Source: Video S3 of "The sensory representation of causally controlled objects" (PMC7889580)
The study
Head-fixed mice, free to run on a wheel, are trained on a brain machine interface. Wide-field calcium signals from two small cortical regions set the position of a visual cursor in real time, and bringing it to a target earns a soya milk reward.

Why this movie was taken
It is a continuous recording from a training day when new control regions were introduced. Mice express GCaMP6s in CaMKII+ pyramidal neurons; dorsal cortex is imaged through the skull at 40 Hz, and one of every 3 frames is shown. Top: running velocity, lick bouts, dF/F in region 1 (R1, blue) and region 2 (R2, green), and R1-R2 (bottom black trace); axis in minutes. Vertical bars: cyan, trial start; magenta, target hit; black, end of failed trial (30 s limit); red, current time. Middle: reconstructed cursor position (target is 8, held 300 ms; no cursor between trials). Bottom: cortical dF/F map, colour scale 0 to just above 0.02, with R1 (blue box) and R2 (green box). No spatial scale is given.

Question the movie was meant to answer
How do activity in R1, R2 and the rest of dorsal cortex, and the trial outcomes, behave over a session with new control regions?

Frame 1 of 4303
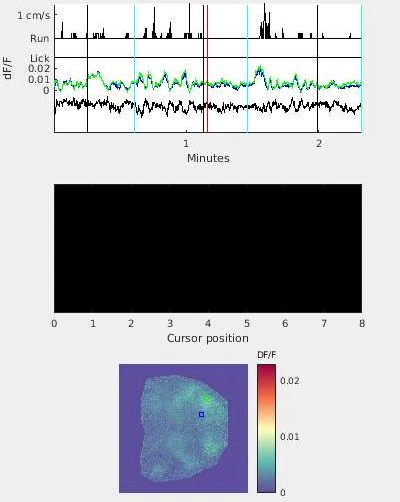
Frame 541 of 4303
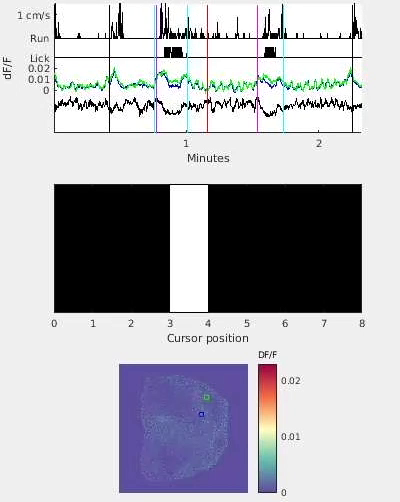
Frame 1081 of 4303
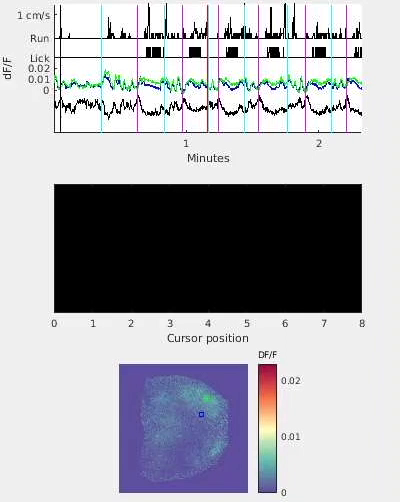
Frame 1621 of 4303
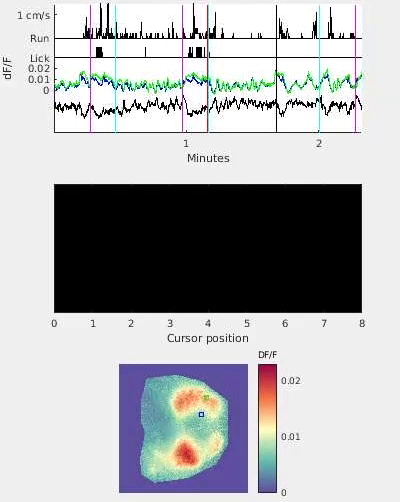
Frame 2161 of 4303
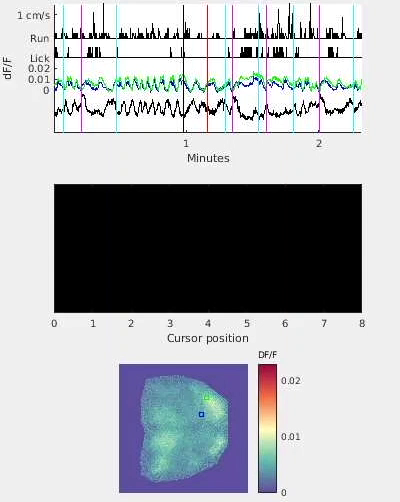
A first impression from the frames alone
R1-R2 changes from a nearly flat line with isolated long post-hit troughs into a sawtooth that repeats with every trial. Seen: in frames 1, 123 and 984 the difference is mostly flat and noisy although R1 and R2 share clear peaks. Early hits (246, 369, 541) leave broad, flat-bottomed troughs. By 3073-3811 the difference swings almost continuously: a peak at the hit, a fast fall, then a ramp through the interval before the next cursor. The early common peaks were at least as large, so this is not simply more activity. Inference: the relation between the two regions was reorganised around the trial cycle within one session. Learned separation, entrainment to a regular trial rhythm, or a passive rebound after each reward, unmasked by frequent hits, could each explain it. The ramp begins with no cursor present, so direct visual feedback is not needed for that phase.

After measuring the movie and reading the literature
Two brain signals separate more as rewards accumulate
As a mouse got better at steering a cursor with two patches of its cortex, the difference between the patches became a wave repeating with each rewarded trial, seemingly because rewards came more often, the mouse licked for less time after each, and the task waited for the signal to settle before the next trial.

Causes cannot be settled from this one session of one mouse; what follows separates what is seen from what is inferred.

The first reader saw the difference between two control regions, R1-R2, turn from a mostly flat line with isolated troughs into a sawtooth repeating with each trial. I rebuilt the hour-long trace from the scrolling plot. The change is there. SD of R1-R2 rises from 3.2 to 4.5 pixels while R2 alone stays level, and hits per block go from 5 to about 20. Noise is constant, so the plot was not rescaled.

The trough after each hit is equally deep all session. It recovers sooner late on. In a fixed window 8-11.4 s after a hit, R1-R2 reaches that hit's own peak in 0 of 17 early and 20 of 40 late intervals. It usually peaks over a second before the next cursor (37 of 40), so it does not simply climb into the trial. Yet the level is not new: early trials and early unrewarded failures often reach it too. What changes is how soon it follows a reward.

Maps show why the trough exists. Reward collection activates frontolateral cortex on both sides, more at R2 than R1. Licking shortened from 5.4 to 1.5 s per reward. Pairing early and late hits on lick time leaves no detectable change (later higher in 7 of 11 pairs, p=0.41), although pairing on the time of the last lick does (11 of 17, p=0.04). Licking is thus the leading account, not a proven one. In the late interval R2 falls first and then R1 recovers.

Specificity is weak. Difference-to-sum variance grew 1.70-fold for R1/R2, 1.45-fold in the median of distance-matched pairs and 2.43-fold in the mirror pair. By the reader's own criterion this counts against reorganisation of the trained pair, though R1/R2 ranks high on raw difference variance.

The task adds timing. A trial may start only once R1-R2 returns to its resting mean. Late starts fall on the descending flank more than shuffled delays would give (p<0.001, 56 starts); early starts do not follow the predicted crossing. Part of the late locking is therefore probably imposed by the rule.

The paper already reports the core: R1-R2 modulation grows within a session in seven mice (Figs S2D-E) and regions decouple beyond hits (Fig S1B). Only the description of the interval after reward is left as new, and it is probably ordinary.

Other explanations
1. Learned reorganisation specific to R1/R2 as main cause of the between-trial wave (about 20%). For: SD of the difference also grows inside trials; R1/R2 is at the 93rd percentile of pairs for raw difference variance; some lick controls leave a time effect. Against: difference-to-sum variance rose 1.70-fold for R1/R2, but a median 1.45-fold in 1,237 distance-matched pairs (71st percentile), and 2.43-fold in the mirror pair that controlled nothing. In trials only, R1/R2 is at the 52nd percentile (1.32 vs 1.31), and in sparse map samples raw R1-R2 variance in trials barely changed (1.02-fold). Pairs overlap and are not independent.

2. Anticipation, or producing the target pattern with no cursor (about 8%). For: 20 of 40 late intervals reach the last hit's level before the earliest possible start, and R1 does recover at the end. Against: the level matches early rest and unrewarded failures, start timing depends on the signal, and the effect is not detectable in 11 lick-matched pairs.

3. Blood-volume signal or moving baseline shaping the post-lick dip (contributor, untestable here). Only 470 nm, no haemodynamic correction, 20 s tenth-percentile baseline. Against a simple undershoot: early reward responses were longer yet had no overshoot.

4. Display rescaling: excluded by constant noise.

5. Current visual feedback driving the recovery phase: not possible in that phase, as no cursor is shown.

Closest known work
PMC7889580 (opened), nearest: the source paper. Same: growth of R1-R2 within a session, decoupling beyond hits. Left as new: only the description of the 8-14 s after reward and its link to the start rule, in one session.
PMC13609482 (opened in passages): mouse mesoscale closed-loop feedback with a ROI1-ROI2 rule and 10 s rests. Same: mice cross threshold by raising ROI1 or lowering ROI2; traces include rests. Differs: change over days, haemodynamic correction; no rest-period recovery wave in the passages read.
PMC12119086 (opened in passages): activity-independent GFP signals in behaving mice comparable to sensor signals and uneven across cortex. Relevant to the uncorrected dip; no interface task.
PMC4994425 (abstract only): decorrelation brain machine interface task using neuron activity; not opened.

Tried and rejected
First stitching used 15 px per 8 frames; longer spans gave 14.8, so traces were re-extracted. Two bar and blue-line detectors failed on compressed colour. Blue R1 is hidden under green in 45% of columns, so R1 comes from rings around the boxes in the maps. Display gain of the black trace is only approximate (about twice that of R2), so R1-R2 is given in pixels. Rank partial correlations were inconclusive because lick time and session time are collinear (rho -0.85). My first reading, that the overshoot is R2 falling and not R1 rising, was dropped: in the late interval R1 also recovers. Automatic box finding in mmc2 failed.

